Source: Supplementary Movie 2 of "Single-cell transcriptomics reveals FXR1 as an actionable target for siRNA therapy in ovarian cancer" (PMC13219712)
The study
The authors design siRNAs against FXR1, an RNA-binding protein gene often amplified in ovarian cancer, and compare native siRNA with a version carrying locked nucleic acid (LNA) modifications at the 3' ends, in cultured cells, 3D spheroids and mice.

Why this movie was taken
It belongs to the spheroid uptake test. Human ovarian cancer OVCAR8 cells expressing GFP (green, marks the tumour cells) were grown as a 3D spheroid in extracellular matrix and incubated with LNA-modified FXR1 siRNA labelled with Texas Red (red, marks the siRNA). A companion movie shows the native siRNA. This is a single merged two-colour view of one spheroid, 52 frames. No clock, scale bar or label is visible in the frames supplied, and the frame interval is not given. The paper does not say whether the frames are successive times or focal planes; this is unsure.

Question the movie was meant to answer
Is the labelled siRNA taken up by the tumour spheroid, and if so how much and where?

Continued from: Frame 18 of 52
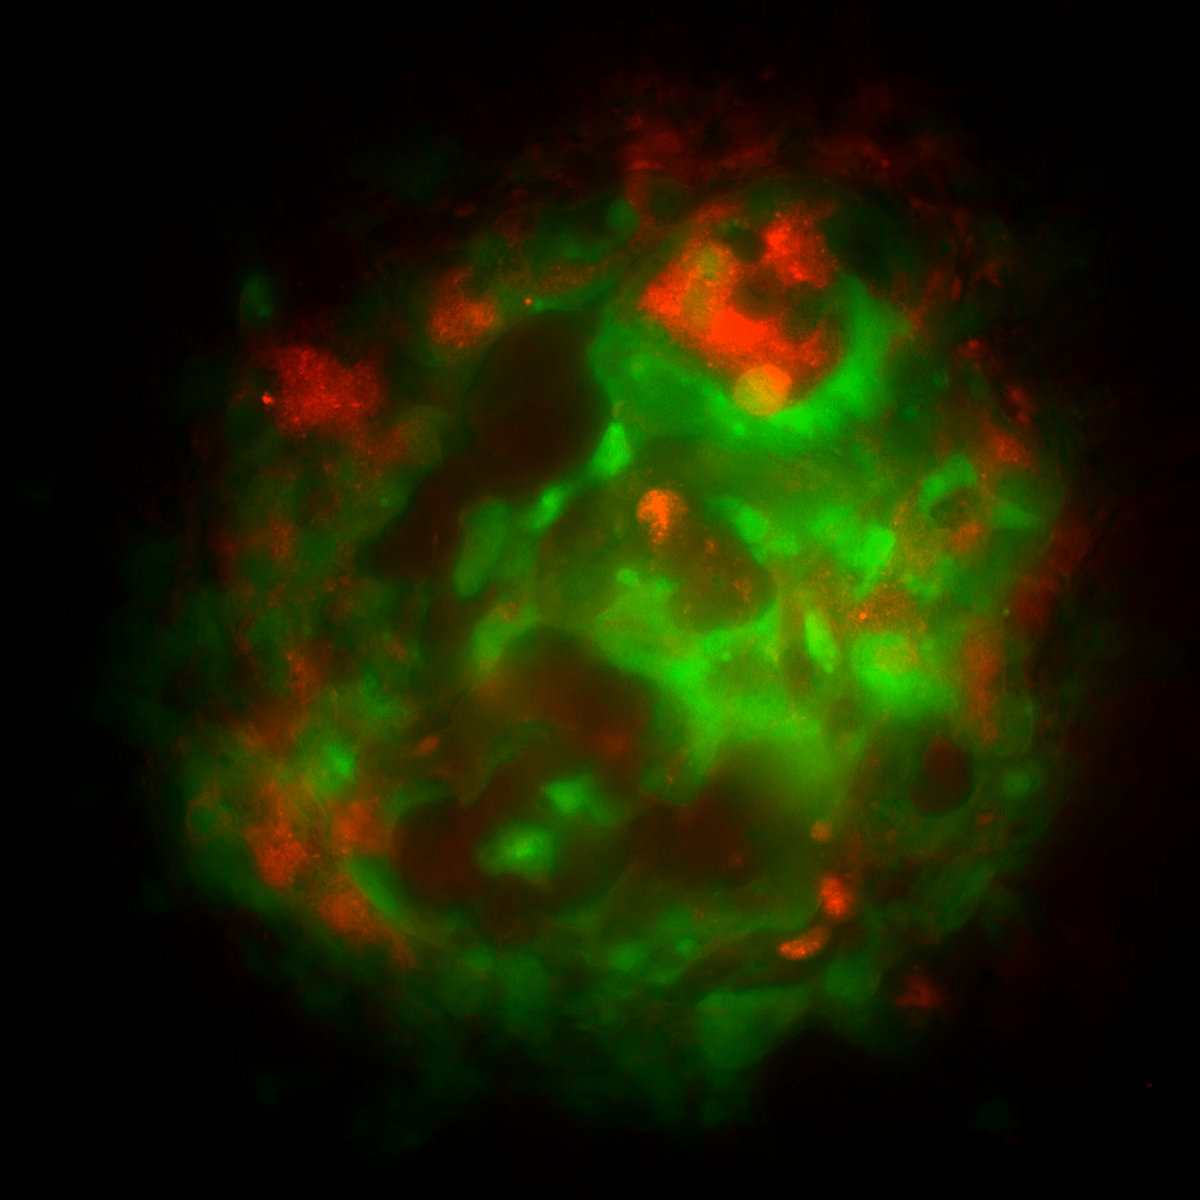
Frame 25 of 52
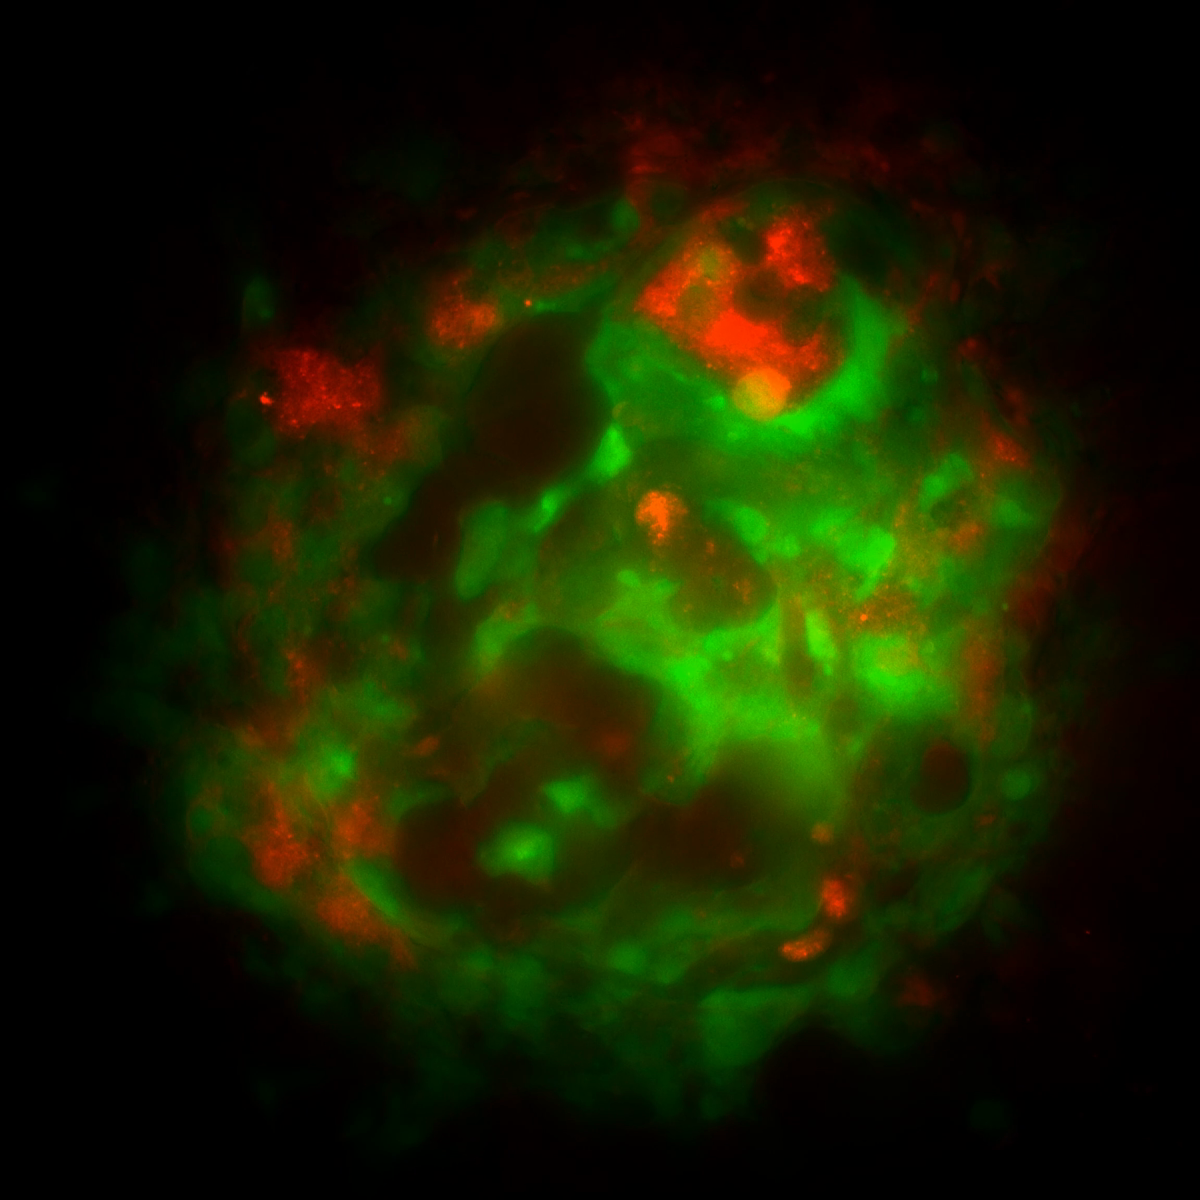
The spheroid is mainly holding its captured siRNA, with no new compartment clearly filling. The granular bodies within the GFP-bright crescent and the grainy body deeper in keep strong Texas Red signal and nearly the same texture, while the outer rim and the cluster farthest from the crescent weaken slowly. This supports binding or trapping inside, because freely exchanging siRNA should even out. Release from weaker sites or bleaching could still explain the peripheral loss.

The rounded body against the crescent is an exception. Its Texas Red rises by about 15% while its GFP stays almost constant and its outline holds, so it is probably still taking up or binding siRNA rather than losing GFP, though overlap with the loaded material beside it could contribute. A second rounded GFP-positive body, embedded in the granular mass, instead dims in both markers. Small GFP shape changes in cells beside the crescent could be cell movement or slight focus drift.

The puncta among GFP-positive cells persist without clear transport or spreading. Retention is therefore better supported than productive delivery: neither cytosolic release nor FXR1 silencing is shown.

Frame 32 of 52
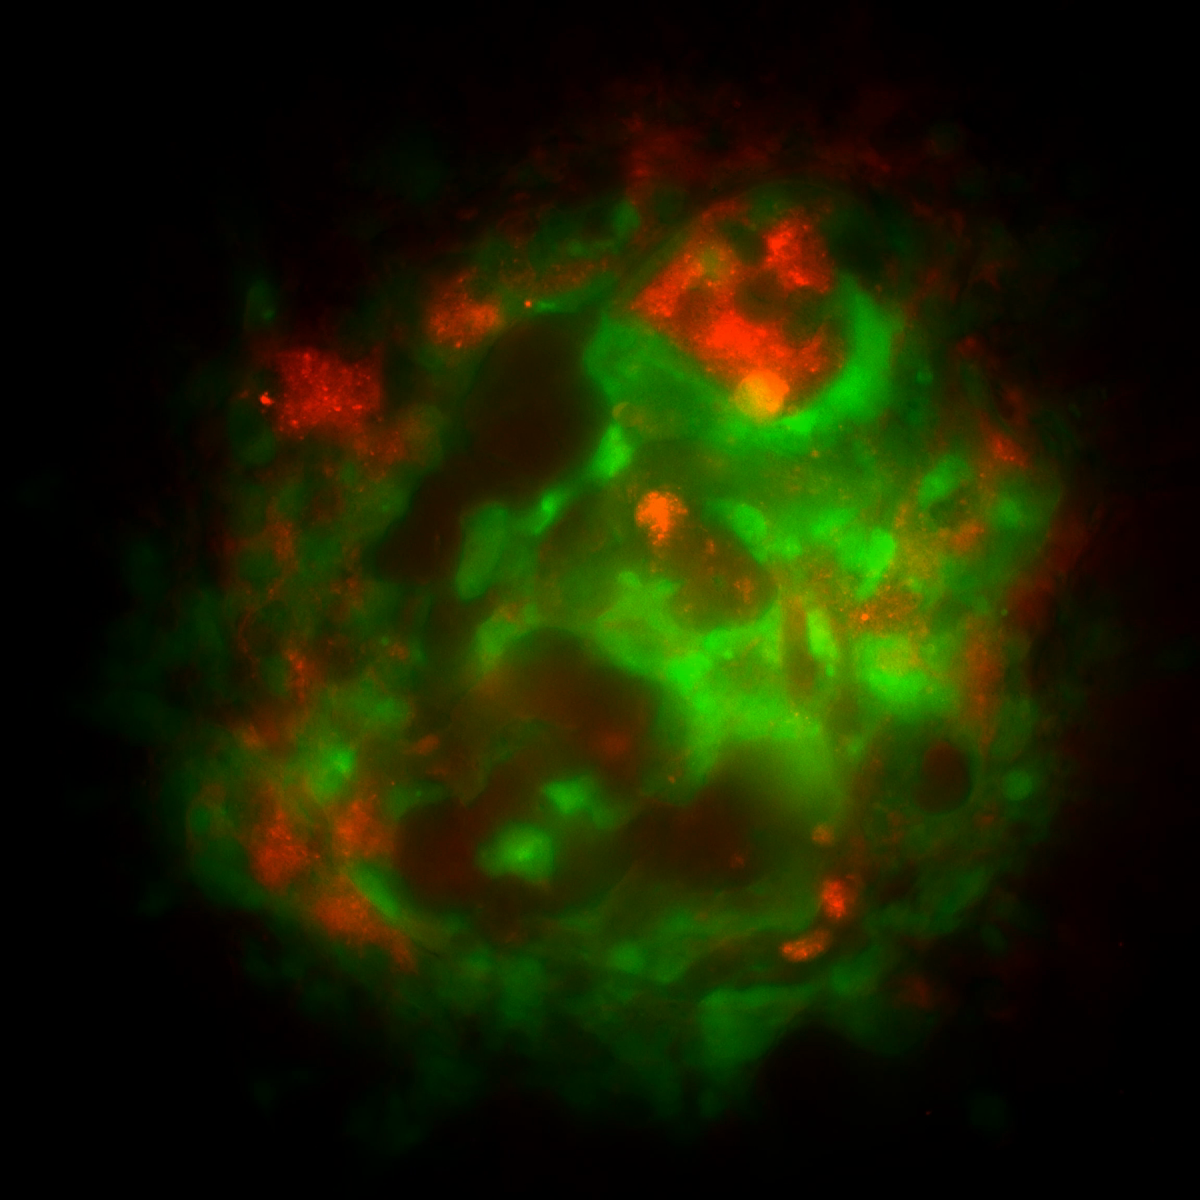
A rounded GFP-positive body embedded in the siRNA-loaded granular mass abruptly loses its GFP. It had been dimming slowly, then between frames 27 and 28 its remaining GFP drops to the level of the material around it, while neighbouring cells hold their shape and brightness. Escape of cytosolic GFP through a ruptured membrane would act this fast, so it was probably a dying tumour cell; extrusion or movement out of focus is possible. Its place stays visible as a rounded area with less Texas Red than its surroundings, so this body was not a strong accumulator when it lost GFP. A second embedded GFP-positive body above it fades gradually.

The granular bodies as a whole hold strong Texas Red, with a slight decline, while the peripheral clusters, outer GFP-positive cells and cavity haze recover a little. The loose pool is therefore no longer thinning. The cluster farthest from the crescent looks more speckled, as label gathering into endosomes or lysosomes would make it, though slight focus drift could too.

The rounded body against the crescent gains more Texas Red, strongest on one side, and its GFP falls only slightly. Uptake or binding at particular sites would do this, though overlap with the loaded material beside it could look similar. Most of the brightest GFP-positive cells still show little label.

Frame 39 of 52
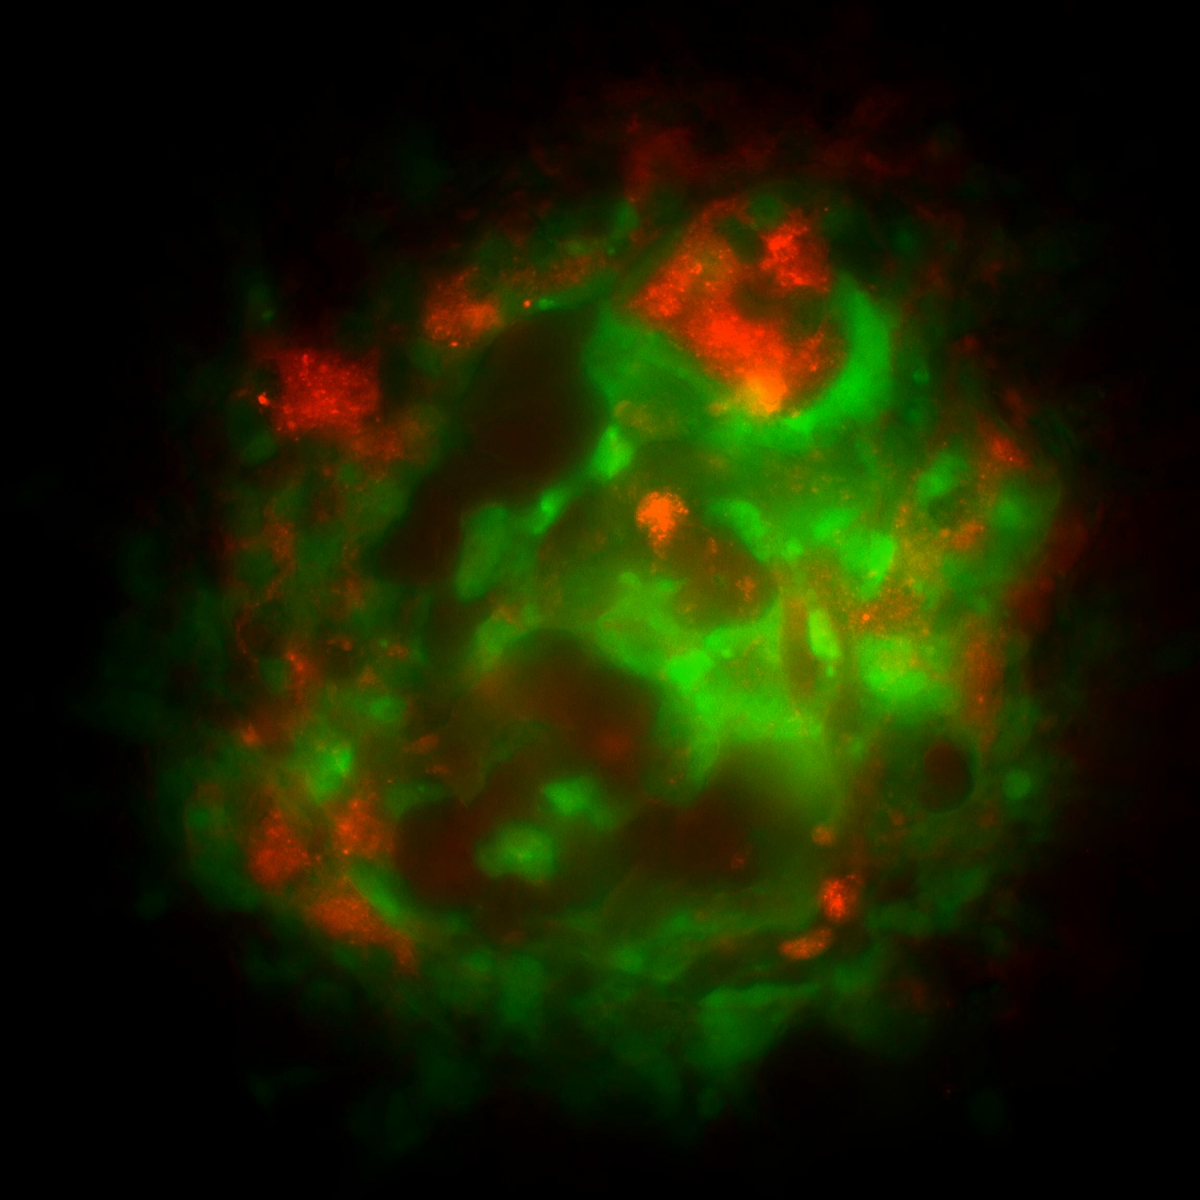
The rounded GFP-positive body against the crescent begins to lose its form, and it may be a dying tumour cell. It still has a smooth, round outline at the start, but after frame 34 that outline blurs and turns irregular, losing about a quarter of its contrast by frame 39, while its GFP falls only by about 5%. This is slow compared with the one-frame GFP loss of the embedded body nearby, so sudden membrane rupture is less likely here; gradual deformation, engulfment by a neighbour or movement out of focus would fit better. The stable crescent and deeper grainy body argue against a field-wide focus change.

This weakens my earlier use of this body as support for uptake by living tumour cells.

The spheroid is also filling new sites. Several small bodies between the far peripheral cluster and the large cavity brighten steadily in Texas Red, the clearest almost doubling, while the haze around them stays flat and the cells nearby keep their sharpness. Label gathering into endosomes or lysosomes, or uptake by single cells or debris, would do this better than a display change would. Where the embedded body lost its GFP, Texas Red now rises too, which suggests that siRNA enters or binds the remnant after the cell fails. Most of the brightest GFP-positive cells still show little label.

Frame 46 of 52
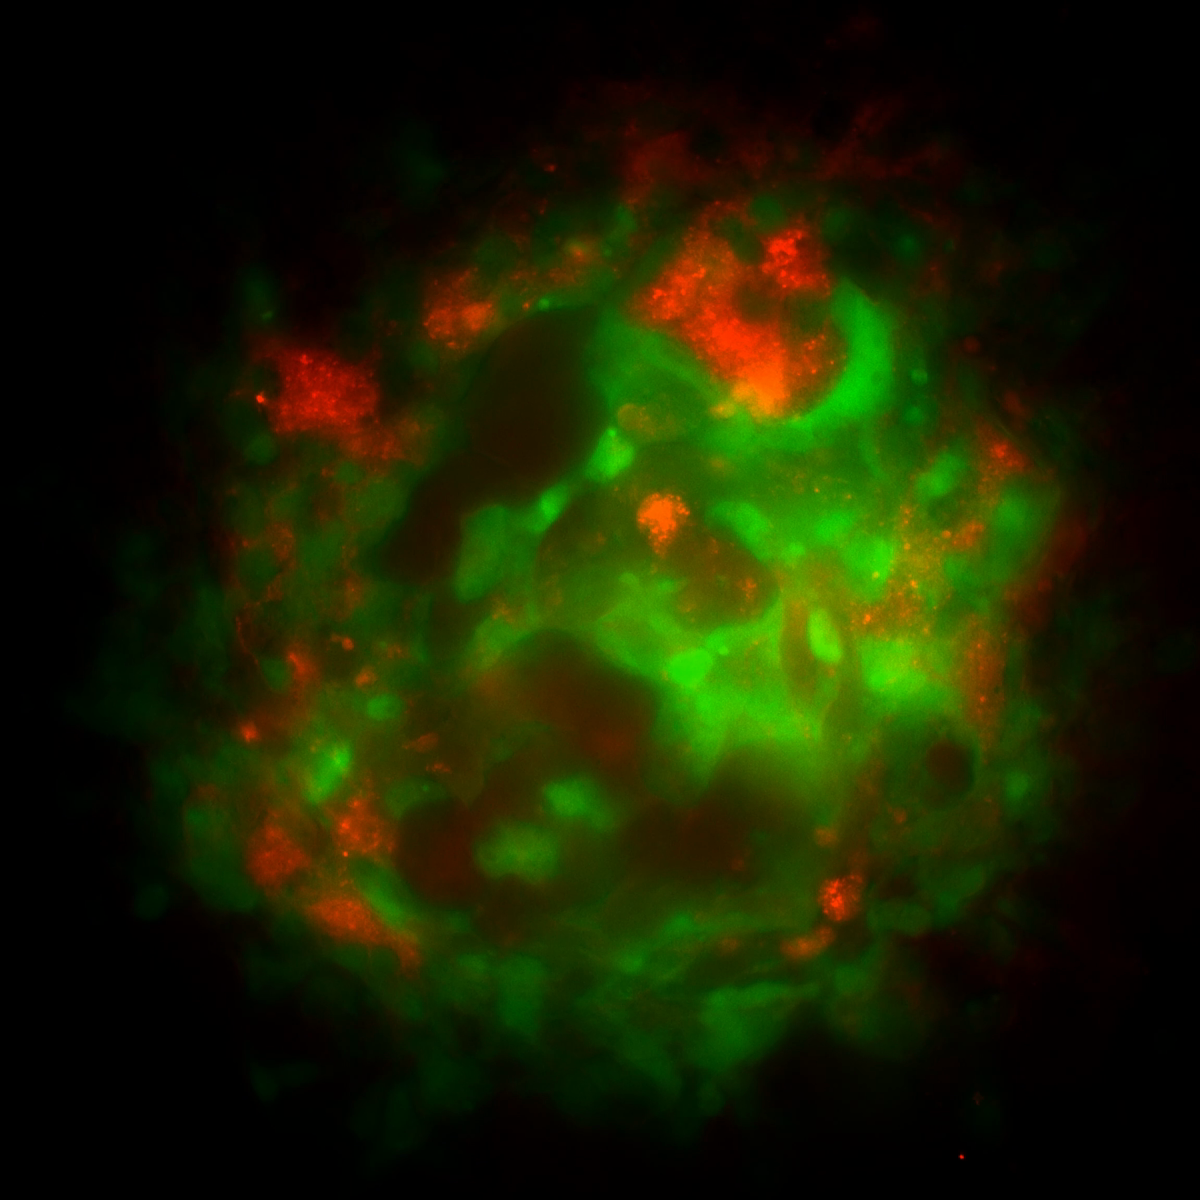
The spheroid keeps its captured siRNA and goes on loading small new sites. The small bodies between the far peripheral cluster and the large cavity brighten by another 20 to 30% and become compact and sharply set off, while the signal around them does not change. A further patch beside the large cavity near the rim roughly doubles. Slow concentration of label in vesicles, single cells or debris would fit.

The rounded body against the crescent does not recover. Its outline keeps fading and its GFP falls by about another tenth, until a mixed GFP and Texas Red patch remains at the base of the loaded granular bodies. This favours lasting loss, deformation or engulfment over a brief excursion out of focus, though it does not prove death.

Among the GFP-positive cells on the crescent's outer side, Texas Red resolves into more distinct puncta, while the diffuse signal between them stays level, so loose label is not visibly fading there. Endosomes or lysosomes concentrating label would look like this, as would surface aggregates. The same cells lose some sharpness in GFP, so a small focus change may contribute. A few GFP-positive cells round up or elongate, perhaps through movement. Most of the brightest GFP-positive cells still show little label, and cytosolic release remains unshown.

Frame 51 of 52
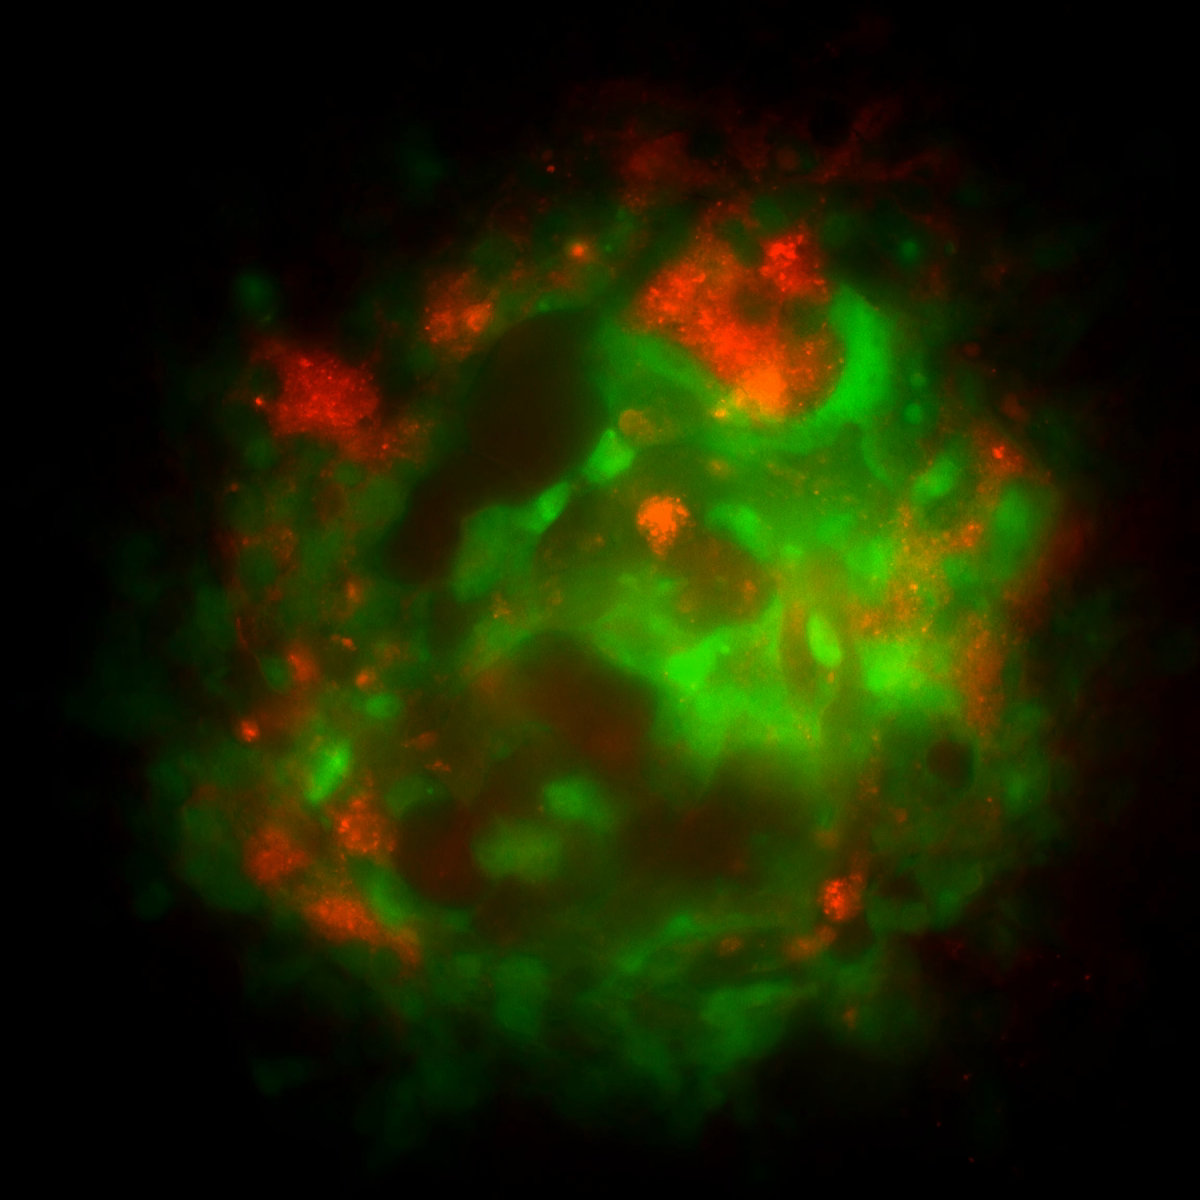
The spheroid ends this stretch holding siRNA in the same main compartments, while the small new sites go on filling. The granular bodies inside the crescent and the deeper grainy body keep their Texas Red, and the collapsed body remains only a mixed patch at the crescent's base, supporting its lasting loss. The small bodies near the far cluster mostly brighten further. Beside the large cavity near the rim, a diffuse patch gives way to one compact spot, about two thirds brighter than at frame 46, as gathering into a vesicle or aggregate would produce.

Among the GFP-positive cells outside the crescent, puncta change arrangement while the nearby grainy body stays put. Vesicles carried in living cells would do this, but the GFP-positive cells there lose sharpness at the same time, so focus drift or cell movement is about as likely, and single puncta cannot be followed.

Overall, labelled siRNA reaches the interior, but patchily: GFP-poor bodies hold most of it, and most of the brightest GFP-positive cells show little by comparison. Accumulation and retention are well supported, uptake by living tumour cells only plausibly so. Cytosolic release, silencing and any LNA advantage need other evidence.

